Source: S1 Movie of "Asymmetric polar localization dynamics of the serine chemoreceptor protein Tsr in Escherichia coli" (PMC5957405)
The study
The authues image living E. coli K-12 (strain BW36931) making a fusion of Tsr, a chemoreceptor in the inner membrane, to the fast-maturing yellow fluorescent protein Venus. The fusion is expressed at a low level from a single chromosomal copy under the phoA promoter. They use photobleaching, recovery and single-molecule imaging to study how Tsr is placed at the cell poles.

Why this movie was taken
It is the whole-cell photobleaching test. A single cell, attached to polyethyleneimine-coated glass, is lit continuously with a 488 nm laser, so Tsr-Venus made before filming is bleached while it is recorded. Single panel, greyscale; bright signal is Tsr-Venus fluorescence. Labels printed in the first frame mark the "old" and "young" poles, as assigned by the authors. There are 1316 frames at 30 frames per second; the printed clock runs from 0 s to 43 s. The frame is 39 by 36 pixels; no scale is given.

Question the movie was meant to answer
How does the Tsr-Venus signal at each pole, and elsewhere in the cell, change over time under continuous illumination?

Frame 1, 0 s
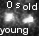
This *E. coli* cell holds most of its visible Tsr-Venus in two polar accumulations, one at the old pole and one at the young pole made at the last division. Tsr is a serine receptor that spans the inner membrane. In other work, its homodimers pack as trimers and, with CheW and the kinase CheA, build large arrays (PMC6606802). Serine lowers CheA activity, so less phosphorylated CheY reaches the flagellar motors and the cell tumbles less. New receptors are thought to enter the membrane along the cell, diffuse, and be captured by existing clusters (PMC2691949), with polar curvature probably helping (PMC5364426).

Both poles already shine strongly, while the membrane between them gives only a weak, grainy signal, as expected if few receptors are free there or they move too fast to resolve. Both patches look close to display saturation, so their brightness cannot show which pole holds more Tsr.

The laser will now destroy Venus fluorophores throughout the cell. Dimming will therefore mainly report bleaching, but a pole would also dim if its receptors moved away, and only a matching gain next door would tell the two apart. With the whole cell lit, no protected pool can refill a pole; once the existing signal is gone, new spots could reveal freshly matured Tsr-Venus.

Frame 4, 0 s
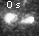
Both poles keep their Tsr-Venus accumulations, and bleaching is not yet detectable about a tenth of a second into the recording. The signal looks somewhat broader, most clearly at the young pole on the side facing midcell, but this is unlikely to be receptor recruitment. Synthesis and Venus maturation take minutes, and a membrane receptor diffusing at roughly 0.1–0.3 µm²/s, a plausible range for a free chemoreceptor, would move only about 0.2–0.3 µm in this time. The sparse receptors between the poles could hardly supply such a gain. The surroundings also look slightly brighter, so the first exposure probably caught less laser light, or this is ordinary frame-to-frame noise.

The old-pole signal still tapers toward midcell, which could mean that some Tsr sits in the membrane flanking the cap, though blur could produce the same shape. This frame may therefore be a better starting level for judging the decay than the first.

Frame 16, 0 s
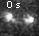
Bleaching is now starting to darken the cell's Tsr-Venus. Within a fraction of a second, both polar signals have become smaller and the young-pole patch has lost some of its saturated brightness, while the old pole keeps a compact, bright core. Each excited Venus risks permanent chromophore damage or a reversible dark state, so many receptors are probably still in place but no longer emitting. The general haze has also faded, probably as autofluorescence and out-of-focus light bleach, and this accounts for part of the apparent drop.

The old pole's extension toward midcell runs along one side of the cell for about 0.4 s, then loses about half its brightness in a tenth of a second while the core beside it stays bright. That persistence favours real Tsr in the flanking membrane over momentary noise. The sudden end suits a group of receptors moving away better than steady bleaching, which should dim the flank more gradually, though saturation may hide earlier losses. Faint spots beside the young pole come and go, so they could be mobile receptors or noise. Saturation still prevents comparing decay rates between poles.

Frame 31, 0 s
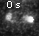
Bleaching has now brought the young pole's Tsr-Venus below the display ceiling, while the old pole still shines near saturation. Over about half a second the young-pole patch shrinks and dims, with the sharpest drop in peak brightness at the end, so part of that last step may be Venus blinking or noise. The old pole probably started with more receptors. If so, the same loss per fluorophore would leave it clipped for longer, and it need not be bleaching more slowly; uneven laser light or focus could also contribute. In other work, old poles often carry more receptor, having had longer to collect it. Tsr is unlikely to have crossed from one pole to the other, because diffusion over a cell length takes seconds or more.

The old pole again has a shoulder facing midcell, but on the opposite side of the cell from the earlier extension, and this side brightens as the other fades. Mobile receptors, or a small cluster, passing around the membrane beside the cap would explain this exchange, although different molecules could be lighting each side. Faint spots along the cell keep changing place, as mobile Tsr or noise would.

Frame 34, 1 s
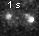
Bleaching continues, but the young pole's Tsr-Venus barely dims over this fraction of a second. Its patch becomes more compact while its centre stays as bright as before or slightly brighter, so the sharp drop noted earlier was probably partly blinking or noise, with a slower loss underneath. The small rise needs no new receptor: fluorophores returning from a dark state, or camera noise, would be enough.

The old pole still shines near the display ceiling, with a slightly smaller saturated area. Its midcell-facing shoulder now shows a distinct spot beside the cap. This could be a small receptor cluster in the flanking membrane, emerging as the signal around it fades, or a few mobile Tsr molecules caught together. One frame cannot separate these from noise; a cluster should stay in place while it bleaches.

A faint spot near midcell is equally uncertain. If real, it is more likely surviving Tsr-Venus than newly matured protein, since much of the original signal remains.

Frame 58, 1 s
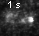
The young pole's Tsr-Venus is losing its compact focus, while the old pole keeps a small, near-saturated core. Over about 0.8 s the young-pole signal dims and breaks into faint patches spread around the pole. Bleaching probably leaves fewer emitters there, and some may be receptors moving within the polar membrane instead of being held in one large array. Patchy bleaching of a fixed population could look similar; a general focus shift is less likely, since the old pole stays sharp.

The spot beside the old-pole cap holds its side of the cell for about another 0.3 s, then fades into haze, so it was more than momentary noise but not a lasting cluster. About 0.2 s later, signal appears on the opposite side of the cell, nearer midcell. A single particle would have crossed nearly a third of the pole-to-pole distance in that time, which is fast even for one freely diffusing receptor. Different molecules appearing in turn are at least as likely. By the end another spot sits beside the cap on that second side.

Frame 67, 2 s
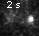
The young pole's Tsr-Venus flickers and ends this interval as dim, scattered haze, while the old pole still keeps a dense, near-saturated core. Over about 0.2 s the young-pole signal briefly regathers into a broader patch, splits again, then loses almost a third of its light in a single step of a tenth of a second. Steady bleaching has been much slower than this, so the step is probably mostly camera noise, blinking or a momentary focus change, and it should not be read as the pole running out of fluorophores. The regathering likewise means the loss of focus I described earlier was partly fluctuation. The faint patches change place between frames, which suits receptors diffusing within the polar membrane, since a free one could move about 0.2 µm in that time. Noise in so weak a signal would look much the same.

The signal flanking the old pole stretches out, then fades to a faint spot on the same side of the cell. A few mobile Tsr molecules bleaching or dispersing would explain this. The old-pole core stays in place, consistent with Tsr held in an array, though saturation hides its losses.

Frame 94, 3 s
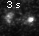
The young pole still has a working population of fluorescent Tsr-Venus. Over about 0.9 s its signal returns as a broad patch, gathers into a bright spot toward one side of the cap, and ends as two weak foci in haze. Averaged over the second half of the interval, the spot remains the brightest place there, so several receptors probably sit together, as in a small cluster, with others moving around them. New synthesis is an unlikely source of the return, because many receptors would have to mature within a fraction of a second.

The changing pattern suits a modest number of receptors or small clusters moving within the polar membrane, with camera noise and perhaps some Venus returning from dark states. That end of the cell could also be bobbing in and out of focus, which would leave the old pole sharp.

The old pole keeps its near-saturated core in place, as an array should. Faint signal stretches from it toward midcell, then recedes, probably mobile Tsr nearby; nothing shows receptors travelling between the poles.

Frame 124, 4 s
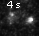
The young pole's remaining Tsr-Venus keeps rearranging within the polar membrane, while the old pole's core stays put. Over about a second, the young-pole signal changes from two foci to a thin arc, then an elongated patch and diffuse haze, ending as one bright spot toward one side of the cell, with a fainter one across the pole. At this speed, these are probably small assemblies or single receptors diffusing around the cap, not one rigid array, with blinking adding to the changes. The final bright spot could be several Tsr molecules briefly close together; new synthesis is not needed.

Beside the old pole, signal toward midcell persists on the same side for roughly half a second, first as a spot next to the core, then as a tail joined to it. That suits slowly moving Tsr at the array's edge, perhaps a small cluster joining it, though blur hides any capture. The core still nears display saturation but now looks more graded, as gradual bleaching would predict.

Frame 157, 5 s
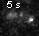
The young pole's fluorescent Tsr is spreading out of the cap into the membrane toward midcell. Over about a second, the signal between the young pole and midcell rises by roughly half and the centre of the remaining light shifts that way. The young half as a whole does not dim, so the pole's low signal now reflects receptors moving inward as well as bleaching. The bright spot travels along one side of the cell, returns briefly with a trail toward the pole, then broadens into a patch stretched along that side. A cluster coming loose or many receptors diffusing out would both look like this. A change of focus along that end could mimic part of it. This weakens my earlier picture of Tsr confined to the polar cap.

The old pole's core stays in place and dims by about a sixth as its near-saturated area shrinks, which suits steady bleaching of receptors held in an array. A weak tail toward midcell persists.

A separate spot near midcell, seen only at the end, could be a mobile receptor or small cluster. One frame cannot show where it came from or whether it is heading for either pole.

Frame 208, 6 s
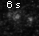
The old pole loses almost half of its remaining fluorescent Tsr-Venus in this interval, most of it within about half a second. Its core holds steady until 6.0 s, then falls quickly without moving. Part of the abruptness may come from earlier losses hidden by saturation. The rest of the cell does not dim at the same moment, so a drop in laser power is unlikely. A burst of bleaching, receptors leaving the array, or local defocus could all contribute. The last frame dips further still, to about the level near midcell, and is probably partly noise.

The young-pole half keeps its spread of receptors, and the brightest part is now a compact patch between the pole and midcell. It persists for about 1.3 s, sometimes blurring, and shifts slowly toward midcell, leaving only a faint polar patch behind. A free receptor would probably have wandered farther, so a slow group of Tsr molecules fits better, which continues the spread out of the young pole.

The earlier midcell spot soon disappears, and weak signal then lies nearer the old pole; these frames cannot link the two. A brief tail beside the old pole also comes and goes, without showing capture or escape.

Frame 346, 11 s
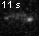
The cell's Tsr-Venus settles into three pools that barely bleach further: an old-pole group, a spread of receptors along the membrane, and a weak young-pole remainder. After its steep fall the old-pole spot does not recover its former brightness. It sags slowly until about 9 s and is back near its starting level by 11 s, always in the same place. The membrane pool between the poles also holds steady for the whole five seconds. Since most of the starting light went within a few seconds, either the survivors bleach more slowly or losses are being offset, by Venus leaving dark states, by exchange with the poles, or by a few newly matured receptors.

The compact patch near midcell disperses within a second into grainy haze. At about 8.7 s a compact spot reappears at the original young-pole position and recurs there for about 1.5 s, briefly almost matching the old pole. Receptors may be held there for a time, and in another cell filmed for this study spots near the fainter pole wander and pause in a similar way. The return to the same place also argues that the young end has not lifted away. By the end a faint arc along one side joins a small young-pole spot, as Tsr diffusing in the lateral membrane would.

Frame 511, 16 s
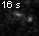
A focus of Tsr-Venus forms at midcell and stays, while the young pole loses its concentration and the old pole keeps a stationary group. From about 13 s, signal gathers along one side at midcell. It dims near 15 s but keeps coming back within about an eighth of the pole-to-pole distance, and is still there, streak-like, at 17 s. It is two to three times brighter than the membrane opposite it or nearer the young pole, and usually about half as bright as the old pole. A freely diffusing receptor would wander most of a cell length in four seconds, so this is probably a slow or transiently anchored lateral cluster. In other work, many Tar receptors sit in small clusters outside the large ones (PMC2691949), and larger complexes move less in the lateral membrane than at the poles (PMC6202326). Different receptors pausing at one favoured place would look similar.

The rest of the lateral haze fades as this focus stands out, and the young-pole spot disperses within about a second. The old-pole spot dims by about a quarter over the interval, with frame-to-frame swings no larger than camera noise would give, so slow bleaching fits. Maturation of Tsr made before filming could feed the midcell focus, but is unproven.

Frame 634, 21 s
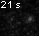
The midcell focus of Tsr breaks up, and a weaker one later forms near the young pole. The midcell signal holds until about 17.6 s, then falls to the level of its surroundings within a few tenths of a second, giving way to an arc of haze. After lasting more than four seconds it ends too abruptly for gradual bleaching of many fluorophores, so the group probably dispersed, or had only a few emitters that went dark together.

From about 19.5 s a compact spot recurs on the flank of the young pole for about 1.5 s, reaching roughly two-thirds of the old pole's brightness, then is weak in the last frame. It stands well clear of noise. Receptors diffusing from midcell could have reached it in that time and been held briefly, but no path between the two places is visible; Venus returning from dark states or newly matured Tsr could also supply it.

The old pole keeps its group in place at nearly constant average brightness until it sags by about a sixth near 21 s. Its sharp points and streaks between frames are no larger than photon noise would produce, so they are poor evidence for blinking. Short extensions toward midcell, lasting longer when averaged, probably mark Tsr in the flanking membrane.

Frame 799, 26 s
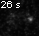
The old pole's fluorescent Tsr brightens by roughly half between about 22 and 25 s and stays up for several seconds, despite continuous bleaching. Its spot also becomes somewhat tighter, while its centre barely moves. A short extension or a second small focus sits beside it at times.

The cell's total light rises too, by about two-fifths, and the membrane around midcell roughly doubles at about 24–25 s before fading again, while the young-pole region hardly changes. Emitting receptors merely moving to the old pole could not raise the total. New light must have come from Venus leaving dark states, newly matured Tsr-Venus, or better focus on that part of the cell; the tighter spot favours some refocusing. Midcell fades after 25 s while the pole stays bright, which is what capture of those receptors would look like, but bleaching of one group and survival of another would give the same pattern.

In the young-pole half, a faint patch flanks the pole at about 22–23 s. A brighter patch flares on the young-pole side of midcell at about 25 s and disperses within half a second. This suits a few Tsr molecules briefly close together without lasting capture.

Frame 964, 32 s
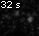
The old pole keeps its small, stationary group of fluorescent Tsr at the raised level, slightly below its peak, for about four seconds more, so the earlier rise was a lasting change and not a flicker. At about 30.5 s the spot fades within about half a second to a weak streak running toward midcell, then returns in place as a broader, dimmer patch. The level after this is only about what it was before the rise. Bleaching or darkening of part of the group, with looser receptors in the flanking membrane, would explain this; the broader shape means mild defocus could contribute. The partial recovery argues against permanent loss of all the Venus there.

In the young-pole half, Tsr haze along one side becomes a modest patch nearer midcell by 32 s. Signal has lingered along that side since about 28 s and shifts toward midcell by about a fifth of the pole-to-pole distance, less than a freely diffusing receptor probably would. A slow cluster is possible, as are different mobile molecules or newly matured Tsr-Venus appearing there. The young pole itself regains no lasting focus.

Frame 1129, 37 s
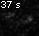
The old pole loses about half of its remaining Tsr-Venus signal between 32 and 36 s, and for about two seconds it no longer outshines receptors in the neighbouring membrane. As it dims, its signal stretches along one side of the cell toward midcell, at about 33 s and again near 35 s. At about 35.6 s a separate spot as bright as the pole lies beside it, roughly a quarter of the pole-to-pole distance away, and then gives way to haze. This is probably one or a few mobile receptors, or a small cluster. The sequence hints at receptors leaving the array, but no departure is resolved, and bleaching at the pole with another molecule lighting up nearby would look similar. The pole's spot recovers slightly in place by 37 s, as slow bleaching of array-held Tsr with a few emitters left would allow.

The patch toward midcell in the young-pole half vanishes within about a second, which weakens my slow-cluster suggestion. A weak patch forms near the young pole at about 36 s and recurs there to 37 s and beyond, nearly as bright as the old pole. It could be surviving or newly matured Tsr-Venus paused near that pole; no arrival is seen, so capture cannot be claimed.

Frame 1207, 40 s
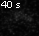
The old pole still holds the only signal that stays in one place throughout, but so few Tsr-Venus emitters remain that mobile receptors can briefly outshine it. Averaged over each second its brightness hardly changes. The broadening, tightening and fading between frames are no larger than photon noise would give, so they say little about blinking or exchange.

The patch near the young pole compacts at about 37.4 s and is gone by 38 s, after roughly two seconds there. That is long for a freely diffusing receptor to stay near one place, so a temporary hold is plausible, but it was not a lasting capture. Another spot then flares on the young-pole side of midcell at about 38.9 s and again at 39.5 s, a little closer to midcell and on the same side of the cell, each time the brightest in the cell for a frame or two. It could be the same receptors after diffusing, others returning from a dark state, or newly matured Tsr-Venus that quickly bleached or dispersed. By 40 s weak haze stretches from midcell to the old pole, probably receptors spread along the membrane, though close to noise.

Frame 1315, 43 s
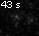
The old pole still holds a localized group of fluorescent Tsr to the end of filming, in nearly the same place and at a nearly constant average level over the last three seconds. Its sharp spot at 41 s, the haze that follows and the flare at 42 s are single-frame swings within the noise of so weak a signal. The group has therefore bled away little further since about 36 s; slow-bleaching Venus, returning dark states, or a trickle of mobile or newly matured Tsr could sustain it.

Receptors outside the old pole brighten slightly at about 40–41 s as haze along one side, most clearly from midcell toward the young pole, then fade. The young pole regains no lasting focus; a weak streak crosses that end at 42 s and is gone within about 0.6 s. In the last frame, a spot on the young-pole side of midcell outshines the old pole; it is probably one or a few receptors in the lateral membrane, but one frame cannot show their origin, age or destination.

Overall, continuous light removed most of the fluorescence at both poles within several seconds, and the young pole also lost signal toward midcell. An old-pole remnant lasted, and signals elsewhere were temporary, the longest at midcell for about four seconds. Nothing resolves receptors being captured at a pole.

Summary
Tsr is an inner-membrane serine receptor. In other work, it forms arrays with CheW and CheA that control CheY phosphorylation and tumbling. At 0 s, this cell held dense Tsr-Venus at both poles and little between them. Continuous light then destroyed fluorophores, but receptors also moved.

The young-pole signal became dim, shifting patches by about 2 s. From about 3.5 to 6 s it spread along the membrane toward midcell, where light rose while the pole faded. Temporary foci then appeared at or beside the young pole (about 8.7–10, 19.5–21 and 36–37.7 s) and at midcell for about four seconds (13–17.6 s), longer than free diffusion would allow. The old pole kept a near-saturated core for several seconds, fell by almost half at 6.0–6.9 s, then remained in one place, rising by about half at 22–25 s and halving at 32–36 s. A stationary old-pole group suits array-held receptors; temporary foci suit mobile Tsr or small clusters. No capture at a pole, or travel between poles, was resolved.

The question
The movie answers this partly. Both poles lose most of their Tsr-Venus fluorescence: the young pole first, within about 2 s and again at 3.5–6 s, the old pole more gradually, with its core bright at 5 s, about half as bright by 7 s, nearly level to 20 s, and weak but present at 43 s. Between the poles, the starting haze fades by 3 s, then signal rises at about 5 s, holds until about 13 s, and declines, with temporary foci throughout.

Decay rates cannot be compared fairly, because both poles begin saturated and the young pole lost receptors as well as fluorophores. Single-frame flickers are mostly no larger than photon noise; changes lasting a second or more are firmer. Late light could be surviving, reactivated or newly matured Tsr-Venus. One cell cannot separate these, or show whether the asymmetry is general.

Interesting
1. The old-pole group stays compact and in place, while young-pole Tsr spreads toward midcell within about 6 s. The young pole may have held small, loosely held clusters and the old pole a larger, more mature array. Confidence is moderate that the difference is real here, low about its cause; focus could contribute. Unsaturated imaging of many cells, with and without CheA and CheW, would test this.

2. The cell's light stops falling steadily: the old pole is nearly level from 7 to 20 s, and total light rises by about two-fifths at 24–25 s, which movement alone cannot explain. Recovery from dark states, maturation or refocusing could. Confidence is moderate in the change, low in its cause. Fixed cells, cells with translation blocked long enough for Venus to mature, focus locking and different laser powers would separate these.

3. A focus stayed at midcell, on one side, for about four seconds and then vanished within a few tenths of a second. It could be a small lateral cluster, a temporary anchoring site, or a future division site. Confidence is moderate that it was slower than free receptors, low about what held it. Faster single-molecule tracking, with FtsZ and membrane markers, would test this.

